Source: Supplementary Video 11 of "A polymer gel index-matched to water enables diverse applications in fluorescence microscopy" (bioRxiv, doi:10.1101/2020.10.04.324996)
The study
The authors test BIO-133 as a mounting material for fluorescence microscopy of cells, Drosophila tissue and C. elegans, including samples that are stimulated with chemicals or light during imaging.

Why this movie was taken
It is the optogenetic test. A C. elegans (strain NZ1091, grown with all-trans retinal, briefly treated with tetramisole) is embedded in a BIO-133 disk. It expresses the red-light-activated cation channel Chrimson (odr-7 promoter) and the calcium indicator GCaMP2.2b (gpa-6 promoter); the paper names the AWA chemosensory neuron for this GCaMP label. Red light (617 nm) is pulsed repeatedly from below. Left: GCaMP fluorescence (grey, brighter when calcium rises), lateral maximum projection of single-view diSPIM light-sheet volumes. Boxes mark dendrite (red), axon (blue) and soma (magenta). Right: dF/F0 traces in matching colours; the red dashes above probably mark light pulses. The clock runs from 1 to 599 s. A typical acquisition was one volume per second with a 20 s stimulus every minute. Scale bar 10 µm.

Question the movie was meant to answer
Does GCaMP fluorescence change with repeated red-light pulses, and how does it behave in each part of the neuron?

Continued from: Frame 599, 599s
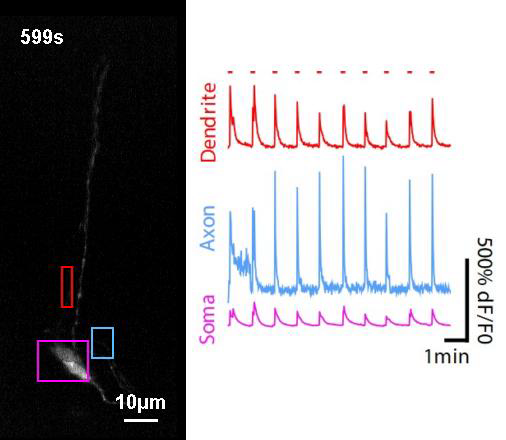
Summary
AWA normally turns odour into depolarisation and calcium entry. Here Chrimson probably supplies the depolarisation, voltage-gated channels probably admit most of the calcium, and pumps and buffers remove it. The boxed cell responded to all ten pulses, starting near 6, 67, 127, 187, 247, 311, 370, 427, 490 and 551 s. Each time GCaMP rose in the soma, dendrite and axon within the same 1 s frame. The axon lost half its rise in 1 to 2 s, the dendrite usually in 3 to 6 s and the soma in 5 to 10 s; the axon was usually near rest within 4 to 12 s, the dendrite within 10 to 20 s and the soma within 20 to 30 s.

A second, overlapping cell, probably the contralateral AWA, responded to only three pulses, at 14, 313 and 493 s, each time after the boxed cell and just as abruptly. It stayed flat at the other seven.

At the second pulse the boxed cell fired twice, at 67 and 71 s, in all compartments. Response sizes varied and the eighth was smallest, but the tenth was strong again, so the system did not run down.

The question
Yes. GCaMP changes with every plotted pulse; the movie answers this clearly for the boxed cell. The onsets follow the dashes' slightly uneven spacing (about 57 to 64 s), which argues against an intrinsic rhythm. The frames at 129, 189 and 429 s show all three compartments active; 167, 307, 449 and 599 s show recovery in the boxed cell.

On the plot the axon gives the largest dF/F0 and a brief peak, the dendrite an intermediate one, and the soma a small, slow one. The images confirm the order of recovery. The compartment comparison is still only partly answered. The second cell contributes to the soma box and slightly to the axon box, one-second sampling hides which compartment leads, and the plotted axon heights and its raised stretch before the second pulse do not match the displayed axon, whose largest rise is the first. In other work AWA needed both Chrimson and retinal to respond to 617 nm light [PMC6894930], so Chrimson is very likely, though this movie has no such control.

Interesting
1. The second cell fires late and intermittently, about 8, 2 and 3 s after the boxed cell. In other work, AWA answered either all or none of four Chrimson pulses, so responsiveness seemed fixed within an animal [PMC6894930]; this cell answers three of ten. Weak drive near an all-or-none threshold would fit, as would input from the boxed cell, perhaps through AIA, which is electrically coupled to AWA [PMC6894930]. Responses 6 and 9 followed the longest gaps, perhaps by chance. I am sure of the pattern, unsure of the cause. Test: vary light intensity and rest interval, illuminate each cell alone, and label the pair.

2. The boxed cell's second response has two steps 4 s apart in soma, dendrite and axon. This could be two calcium spikes within one pulse, or an interrupted light pulse. I am confident of the steps, not the cause. Test: record light output alongside faster imaging or voltage recording, with calcium-channel mutants.

3. After the first, fifth and eighth pulses the boxed soma and dendrite nearly stop fading for several seconds before clearing resumes. Sustained Chrimson current or small further spikes could keep calcium entering. I am fairly confident of the pause, not its cause. Test: vary pulse length and see whether the pause ends with the light.

